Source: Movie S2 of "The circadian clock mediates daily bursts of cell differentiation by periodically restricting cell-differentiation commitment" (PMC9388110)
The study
The authors image OP9 preadipocytes live for several days, following a circadian clock reporter and a differentiation protein in the same single cells, to ask whether and how the cell-intrinsic clock affects differentiation into fat cells.

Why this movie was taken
CEBPA is a known positive-feedback partner of PPARG, the master regulator of fat-cell differentiation. In this line endogenous CEBPA is tagged at its N terminus with citrine by CRISPR. The same field is shown in three panels: left, H2B-mTurquoise (cyan), a nuclear marker used for tracking; middle, citrine-CEBPA (yellow), reporting CEBPA protein; right, Rev-Erbα-mScarlet (red), a nuclear circadian clock reporter. Cells are plated densely to limit division. The differentiation stimulus, 100 nM rosiglitazone (a PPARG agonist), is added at time 0. The printed clock runs from -24.0 to 95.0 h relative to this, with 120 frames, so about 1 h apart. 10× objective. Scale bar 100 µm (printed as "uM").

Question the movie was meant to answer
How do CEBPA level and the clock reporter signal behave over time in the same cells, before and after the stimulus?

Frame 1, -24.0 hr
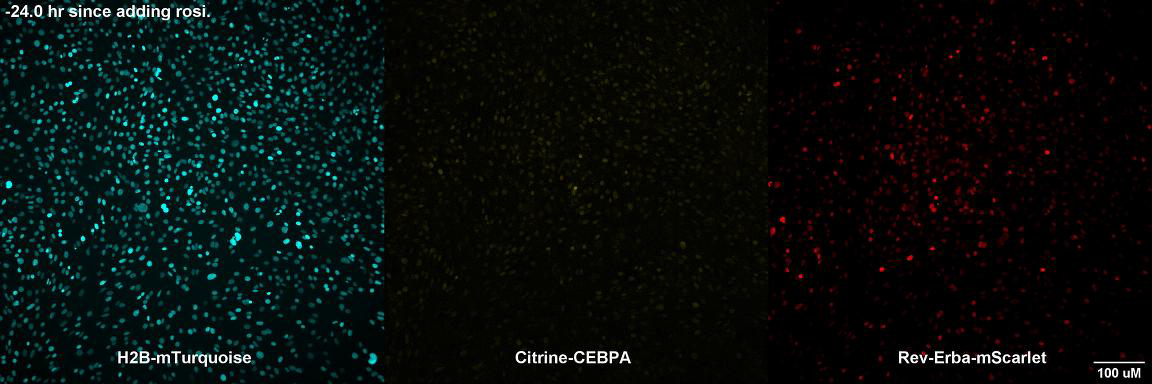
These OP9 preadipocytes are committed precursors held just short of becoming fat cells, and they carry two circuits that the experiment reads side by side. In the differentiation circuit, PPARG and CEBPA each promote the other's expression, so a cell that pushes both high enough can lock into the fat-cell state; rosiglitazone will drive this loop by activating PPARG directly. In the clock, BMAL1:CLOCK switches on Rev-Erbα, whose protein represses Bmal1, giving a roughly daily rhythm that each cell can run alone. The question is whether that rhythm reaches CEBPA, before and after the drug.

A day before stimulation, the cells are still undifferentiated: citrine-CEBPA is faint but detectable in many nuclei, with a few brighter ones, so the loop seems to idle at a low basal level rather than being fully off. H2B marks a crowded layer of nuclei, a density that should limit division. The Rev-Erbα reporter is already strong in some nuclei and barely visible in neighbours. Such differences could mean that cells sit at different clock phases, or that they simply express different amounts of reporter; its weakness toward the field edges may be partly uneven illumination. One time point cannot show a rhythm.

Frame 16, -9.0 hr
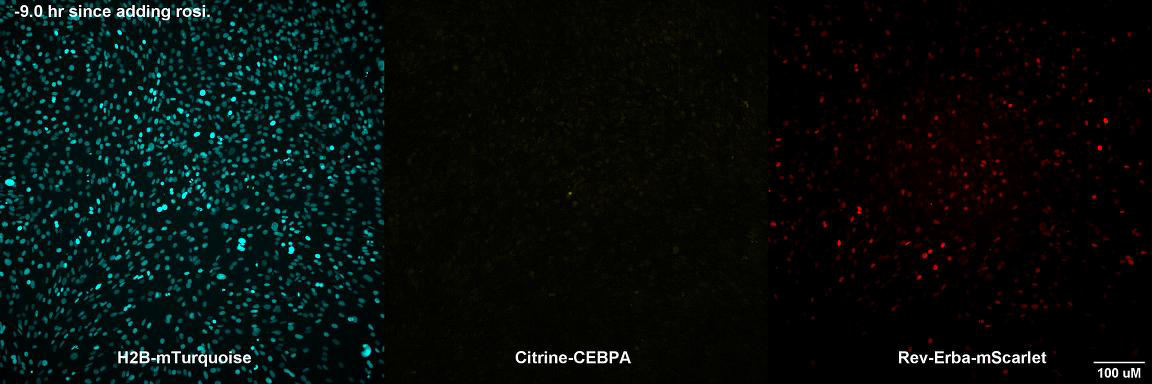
The clocks of most cells run down and restart together. Nuclear Rev-Erbα reporter is already falling when filming begins, loses more than half its starting level by -19 h, bottoms out around -16 to -13 h, then returns in many nuclei by -9 h. The likely cause is feedback: PER/CRY blocks BMAL1:CLOCK at the Rev-Erbα gene, so synthesis stops and a short-lived reporter clears until repression lifts. Shared timing suggests that plating or fresh serum aligned the cells, as in other cultured fibroblast-like cells. A few nuclei stay bright through the trough, so synchrony is incomplete, but differing phase now explains less of the initial brightness variation than I allowed.

Citrine-CEBPA also fades, to about a third of its starting level by -16 h, with half the loss in the first four hours, and has not recovered as Rev-Erbα rises. In the companion line tagged on PPARG, the faint citrine also drops over the first hours of filming, so this is more likely settling after plating or at the start of imaging than clock output. H2B persists, arguing against widespread cell loss, while cells shift into aligned streams.

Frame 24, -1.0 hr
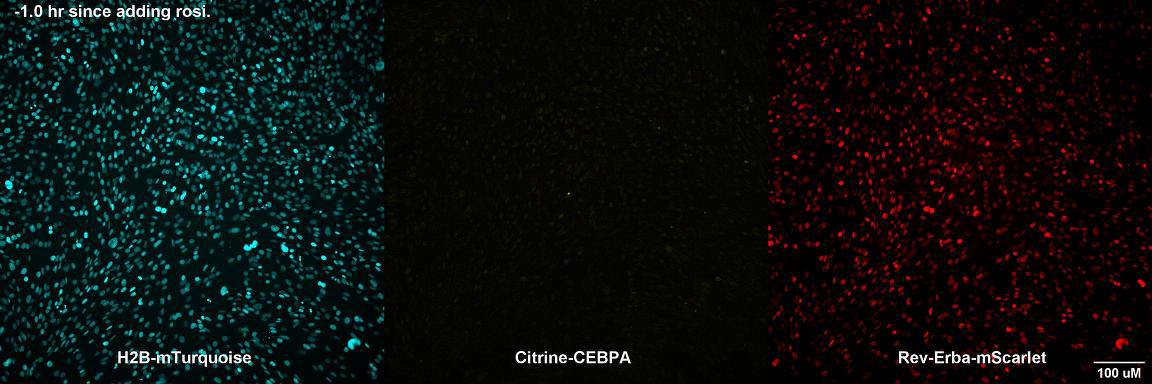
The clocks climb from their trough to a full peak before any drug is present. Rev-Erbα reporter climbs fastest between about -8 and -4 h, spreads from scattered nuclei to most of the layer by -4 h, then levels off at -3 to -2 h. BMAL1:CLOCK is probably driving Rev-Erbα strongly again, and the plateau would mark synthesis coming into balance with degradation as repression builds. Trough to peak takes about 12 h, half of a roughly daily cycle. The previous peak came before filming began, so a full period cannot yet be measured.

Many nuclei that were dark at -9 h now light up, so they were late or low in their cycle rather than lacking reporter. The uneven brightness that persists at the plateau probably reflects expression level as well as phase.

Citrine-CEBPA stays near its floor. Its mean nuclear signal creeps up by about a third while Rev-Erbα rises more than tenfold, too little to show a CEBPA rhythm in or out of phase. Rosiglitazone will therefore meet most cells near high Rev-Erbα and low CEBPA.

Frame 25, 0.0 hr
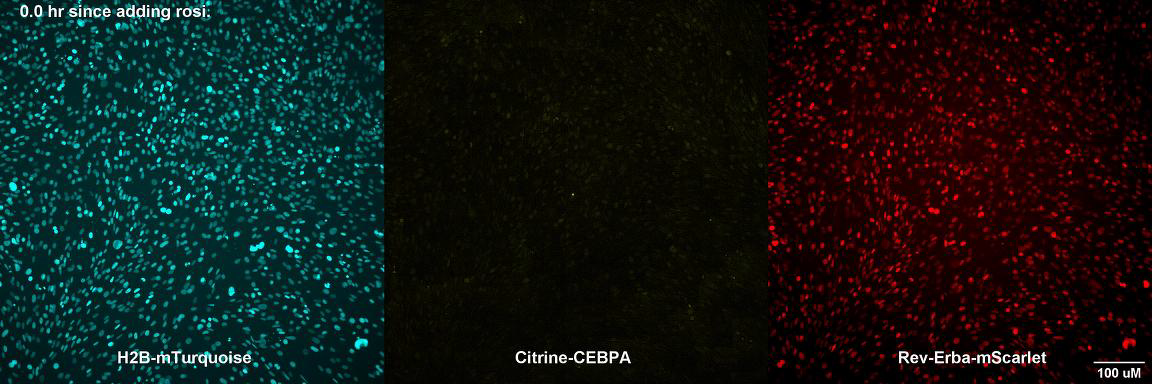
Rosiglitazone has now reached the cells, but neither circuit has visibly answered. The drug should bind PPARG within minutes. A rise in citrine-CEBPA must still wait for transcription, translation and citrine maturation, so a lag of hours is expected. The faint nuclear CEBPA signal stays near its floor, and most nuclei keep their high Rev-Erbα reporter, so stimulation does begin near the clock reporter's plateau.

The glow between nuclei rises in all three channels at once, most likely from the added medium or changed imaging conditions, so the slightly brighter nuclei at this step are not evidence of more H2B, CEBPA or Rev-Erbα. The same nuclei keep their neighbours after a small common shift, so the layer came through the addition without obvious cell loss.

Fresh medium or serum can itself reset clocks in cultured cells. If it came with the drug, later changes in Rev-Erbα timing could reflect handling as well as PPARG activation.

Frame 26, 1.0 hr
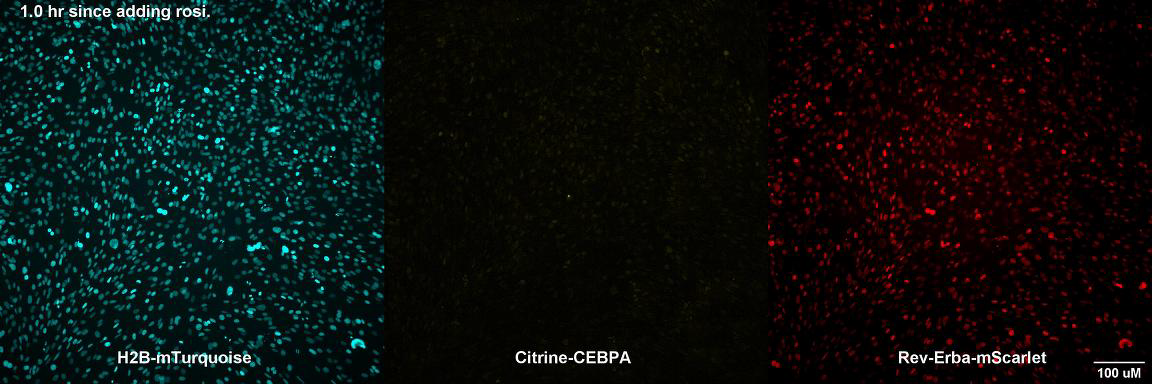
One hour into PPARG activation, the differentiation loop still shows no clear output: citrine-CEBPA remains faint in the nuclei, with no group of cells pulling ahead. This fits the hours-long lag expected for new CEBPA protein to be made and for citrine to mature, so it says nothing yet about which cells will respond.

The clocks are leaving their peak. Mean nuclear Rev-Erbα reporter is about a fifth below its level just before the addition, while H2B brightness in the same nuclei has not fallen, so this is probably a real loss of reporter and not only the end of the glow at drug addition. Repression of BMAL1:CLOCK is the likely cause, and the level had already stopped rising an hour or two before the drug, so rosiglitazone need not have triggered the fall. Some nuclei stay bright, as expected for later clocks.

Most of the glow between cells is gone, leaving a slight excess, so the addition was a brief disturbance. The H2B-marked layer remains intact, with no sign of acute toxicity.

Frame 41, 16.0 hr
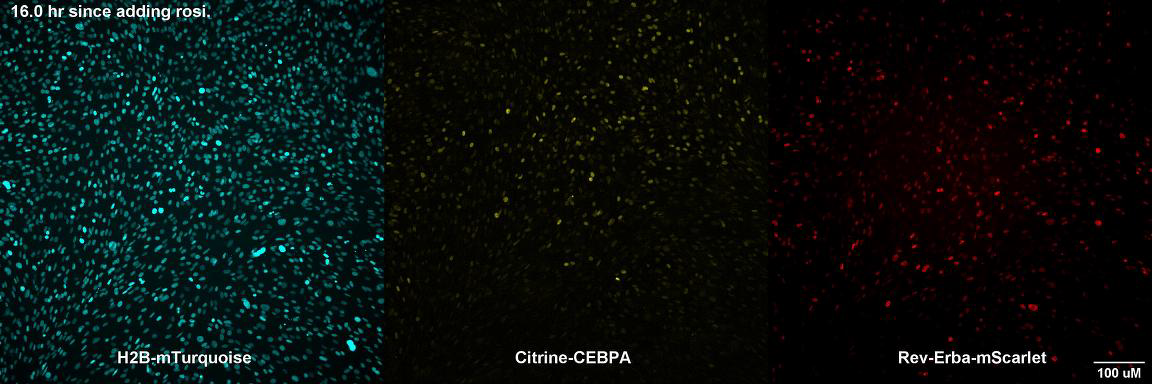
The differentiation loop has now answered the drug while the clock completes another trough. Rev-Erbα reporter loses two thirds of its pre-drug level by 4 h, is lowest around 10-11 h, and reappears in scattered nuclei by 14 h and many more by 16 h. Trough to trough takes about 25 h, a first estimate of the period, and the drug has not visibly stopped or grossly shifted the rhythm.

Nuclear citrine-CEBPA begins to inch up at 2-4 h, is clear by 11 h and brighter by 14-16 h, probably as activated PPARG drives *Cebpa* and CEBPA feeds back. The response is very unequal. The brightest tenth of nuclei about triples between 1 and 16 h while the typical nucleus less than doubles, and clearly labelled nuclei go from about 2% at 3 h to 16% at 15 h. A minority of cells is therefore pulling ahead, as expected if the positive feedback engages cell by cell. The rise starts while Rev-Erbα is still falling and continues as it returns. CEBPA did not rise in the pre-drug trough, so low Rev-Erbα alone is not enough.

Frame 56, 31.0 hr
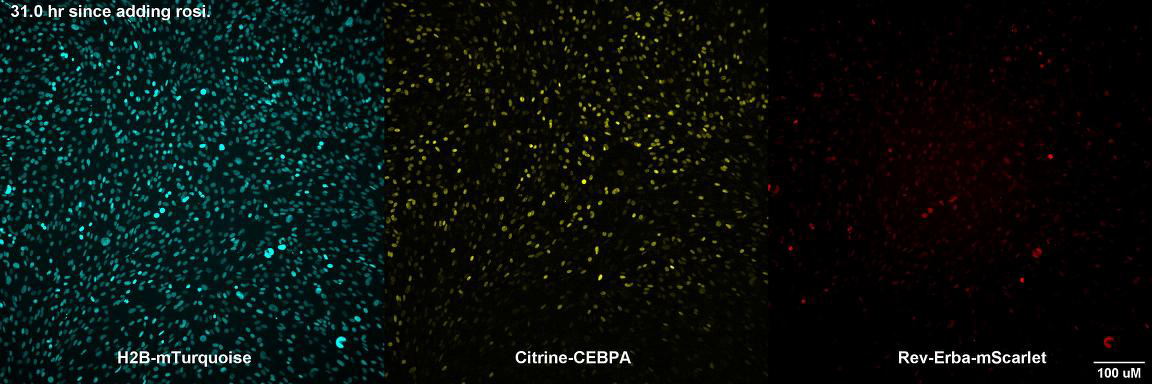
The differentiation loop climbs without a break through a whole Rev-Erbα peak. Rev-Erbα reporter spreads to most nuclei by 21 h, peaks at about 22 h, then falls through 26-28 h and is nearly gone by 31 h. Peaks near -2 and 22 h fit a period of 24-25 h. H2B persists, so this is reporter clearance, not cell loss. A few neighbouring nuclei stay bright until 28 h and then fade, so some clocks run late.

Citrine-CEBPA rises at every stage of this swing: mean nuclear signal goes from 10 to 16 units between 16 and 23 h, while Rev-Erbα climbs and peaks, and on to 24 by 31 h as it falls. The brightest nuclei gain fastest from about 16 to 31 h, and the share of clearly labelled nuclei grows from under a fifth to nearly two fifths. Neither rising nor high Rev-Erbα visibly holds CEBPA back in the layer as a whole. A PPARG-CEBPA loop that reinforces itself, entered by more cells each hour, explains the growth without a clock gate, although gating inside single cells could be hidden in the average.

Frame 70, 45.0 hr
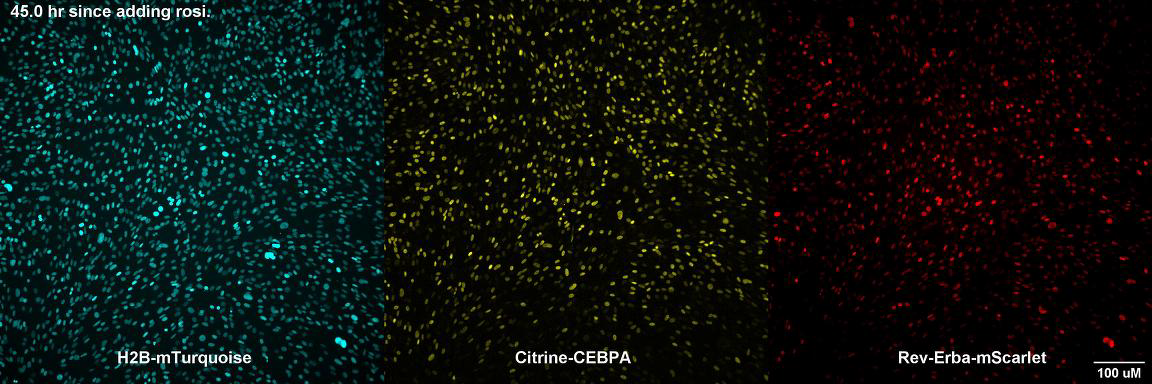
The clock passes through its third trough and climbs again, while CEBPA keeps accumulating. Rev-Erbα reporter is lowest around 33-36 h, returns in scattered nuclei by 38 h and spreads through most of the layer by 43-45 h. Troughs near -14, 10 and 35 h put the period between 24 and 25 h, so more than a day of PPARG activation has not visibly stopped or retimed the clock. Some nuclei still bright at 31-33 h fade as others begin to light at 36 h, so early and late clocks coexist.

The typical nucleus about doubles its citrine-CEBPA between 31 and 45 h, and most of that gain comes after 36 h, while Rev-Erbα rises. The brightest tenth gains until about 40 h and then slows. The laggards are therefore catching up with cells that responded first, so nuclei become more alike, and more than half are now clearly labelled. Rising Rev-Erbα again brings no general halt. The slowing at the top could mean that early responders are nearing a balance of CEBPA synthesis and loss.

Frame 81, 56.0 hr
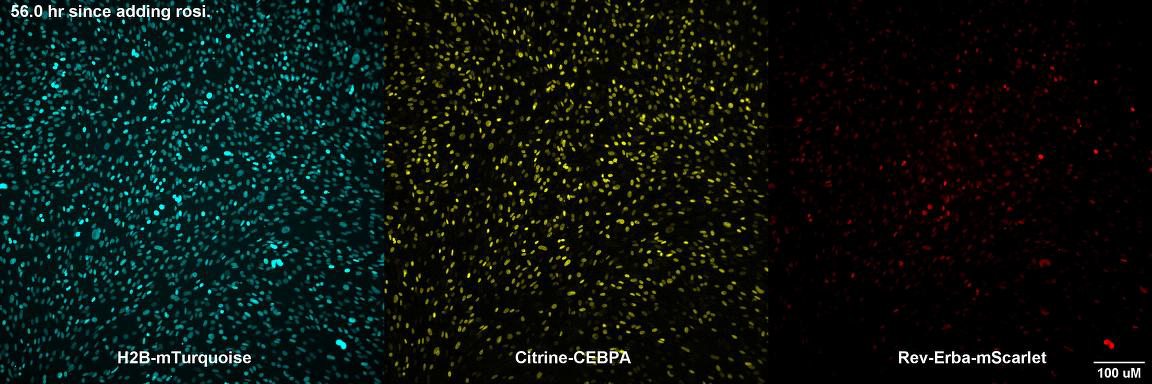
The differentiation loop continues its climb as the clock passes its third peak since filming began and turns down. Rev-Erbα reporter peaks around 47 h, slips by 49-50 h, then falls steeply to faint residual signal in most nuclei by 56 h. Peaks near -2, 22 and 47 h keep the period between 24 and 25 h.

Nuclear citrine-CEBPA rises through both halves of this interval, by about a fifth from 45 to 50 h, around the Rev-Erbα peak, and by a similar amount from 50 to 56 h, as the reporter falls. The typical nucleus gains more than half, including nuclei that were dim at 45 h, so late responders are still joining. The pace does not step up when Rev-Erbα falls, so the layer as a whole gives no sign that the clock is switching CEBPA synthesis on and off.

A central pair of nuclei holds its reporter until 54 h before fading, probably late clocks. A clump unusually bright in H2B, near the scale bar, is still bright in reporter at 54-56 h. Since it dimmed and recovered in each earlier cycle, it probably contains late-cycling cells, too.

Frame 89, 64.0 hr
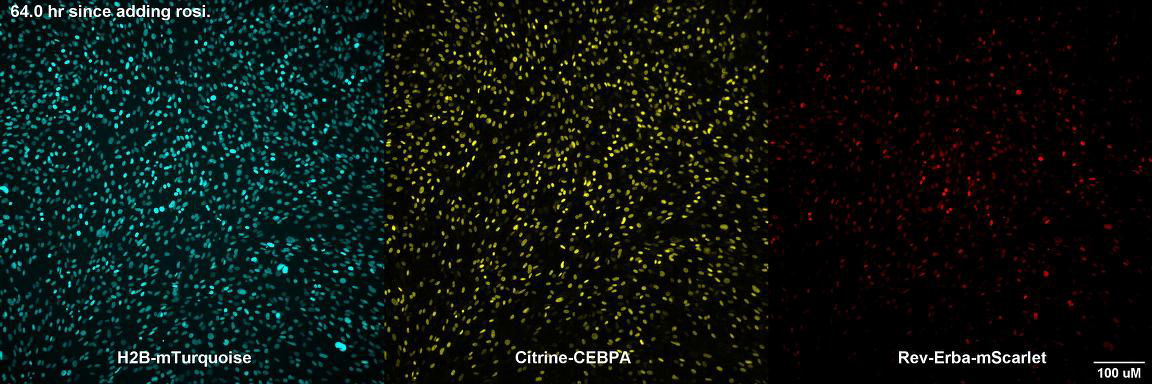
The clocks pass through another trough and start their next rise, while the differentiation loop still adds CEBPA, though more slowly. Rev-Erbα reporter is lowest around 58-60 h, begins to strengthen at 61 h and is clear in scattered nuclei by 63-64 h, probably as repression of BMAL1:CLOCK lifts again. Troughs near 10, 35 and 59 h keep the period between 24 and 25 h after more than two days on the drug. This trough is shallower than the earlier ones: its mean reporter level is more than twice that near 35 h, and more nuclei stay bright through it, so phases are probably spreading.

Nuclear citrine-CEBPA rises by about a sixth on average and by nearly a quarter in the typical nucleus. H2B brightens slightly too, so part of this may be nuclear compaction or focus. The net gain is slowing, as expected if more cells approach a balance of CEBPA synthesis and loss. Few nuclei are near the display limit, so saturation of the picture does not explain it.

The bright clump loses most of its Rev-Erbα signal by about 64 h while keeping H2B, several hours after the layer's trough, as expected for late clocks.

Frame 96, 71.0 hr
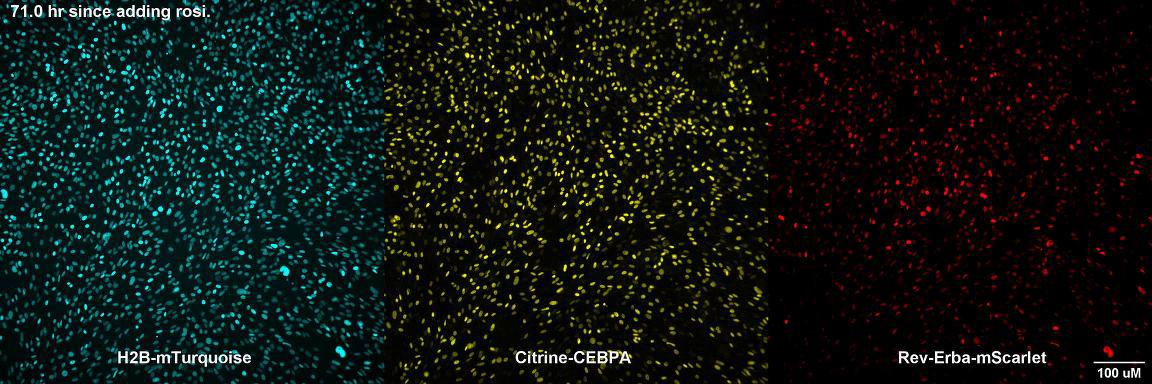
The clocks climb toward their fourth peak of the movie, while the differentiation loop reaches a slow phase in which it holds its CEBPA and adds little. Nuclear Rev-Erbα reporter rises gradually from 64 h in already lit cells, then spreads to many more nuclei by 68-71 h, as expected if BMAL1:CLOCK is driving its gene again. This timing fits the previous peak near 47 h plus about a day, so after three days on rosiglitazone the rhythm still runs. Its uneven brightness again probably mixes phase with expression level.

Citrine-CEBPA is high in most nuclei. It rises by about 5%, no more than H2B does over the same hours, so there is no clear net gain of protein. Because CEBPA grew steadily through the two earlier Rev-Erbα rises on the drug, this slowing need not be clock repression. A balance of synthesis and loss in cells already high in CEBPA is the simpler reading, and roughly a quarter of nuclei remain unresponsive or weak.

The bright clump regains Rev-Erbα signal at about 70-71 h, about a day after its previous recovery.

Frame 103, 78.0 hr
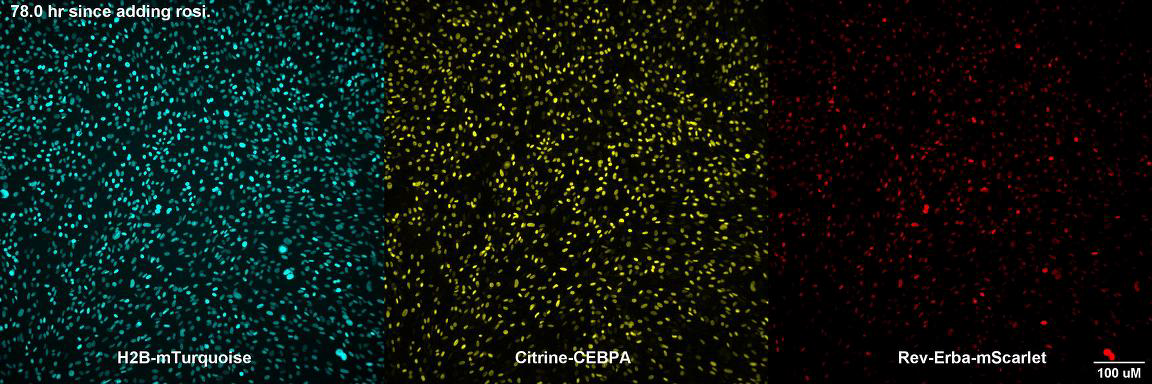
The clocks turn over from their fourth peak and begin to fall, while the differentiation loop keeps its high CEBPA. Rev-Erbα reporter holds a broad plateau from about 70 to 74 h and is about a fifth lower by 78 h, probably because its synthesis is being repressed while existing protein clears. Peaks near -2, 22, 47 and 72 h keep the period close to 25 h after three days of PPARG activation. The decline is slow: six hours after the 47 h peak the reporter had already lost almost half its level. Scattered nuclei stay bright, as does the clump near the scale bar. A broad peak and slow fall are what a layer of drifting clocks would produce.

Nuclear citrine-CEBPA rises by about a tenth, but H2B brightens by 7% over the same hours, so the net gain is small. Neighbouring nuclei still differ in level. Maintained CEBPA suggests that synthesis and degradation are near balance. The brightest sixth of nuclei are close to the display limit and may hide further increase, but the typical nucleus is well below it.

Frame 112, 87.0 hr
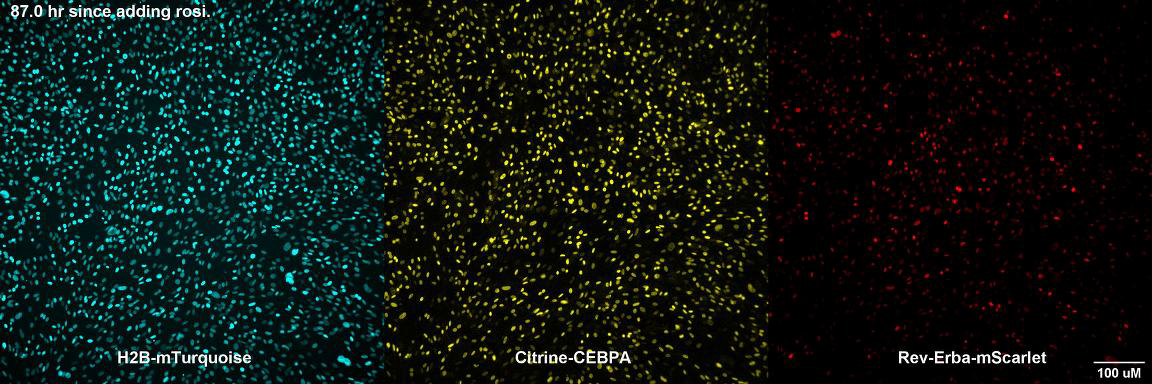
The clocks pass through their fifth trough and begin to recover, but the layer barely goes dark because its cells no longer fall together. Mean Rev-Erbα reporter is lowest at about 84-86 h, roughly 25 h after the low near 59 h, then strengthens slightly by 87 h, probably as repression of BMAL1:CLOCK lifts. This low is still about 60% of the preceding peak, whereas the first trough on the drug fell below a tenth. Individual tracked nuclei still swing strongly, but their peak times are now much more scattered than in the first two days, so drifting phases explain most of the shallowing. Some weakening of individual rhythms may add to it.

The clump near the scale bar fades between about 81 and 86 h while keeping H2B, roughly a day after its previous fade, so it probably contains cycling cells.

Nuclear citrine-CEBPA is level, and slightly lower relative to the brightening H2B, so net accumulation has ended. The typical nucleus lies far below the display limit, so this plateau is probably biological: synthesis by the loop balanced by CEBPA loss.

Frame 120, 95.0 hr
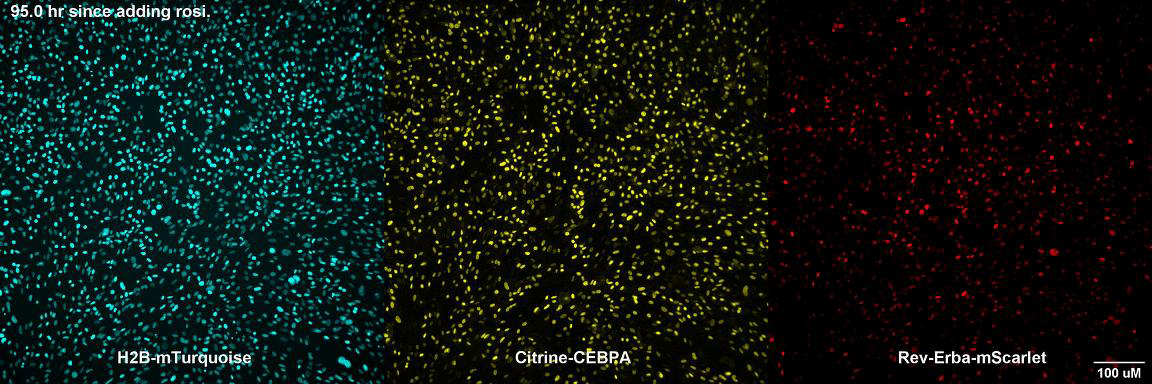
The clocks climb toward what is probably their fifth peak while the cells keep the high CEBPA they built earlier. Rev-Erbα reporter strengthens gradually from 88 to 95 h in a growing share of nuclei, as BMAL1:CLOCK probably drives its gene again. A peak is due at about 97 h, so the movie ends before a turnover can confirm it. The clock has therefore kept cycling at about 25 h through almost four days of PPARG activation, although the cells are now much less aligned with one another.

Nuclear citrine-CEBPA shows no sustained gain and remains uneven between neighbours, with about a quarter of nuclei weak or unlabelled. It never resets with Rev-Erbα, consistent with a self-sustaining PPARG-CEBPA loop, although rosiglitazone is probably still present, so self-maintenance is untested. Its climb was continuous across the layer, with no pause at the Rev-Erbα peaks on the way up, so any clock gating must be sought in single cells aligned by phase or by perturbing the clock.

H2B-marked nuclei regroup around small gaps, probably through cell movement within the layer, since nuclear number does not fall.

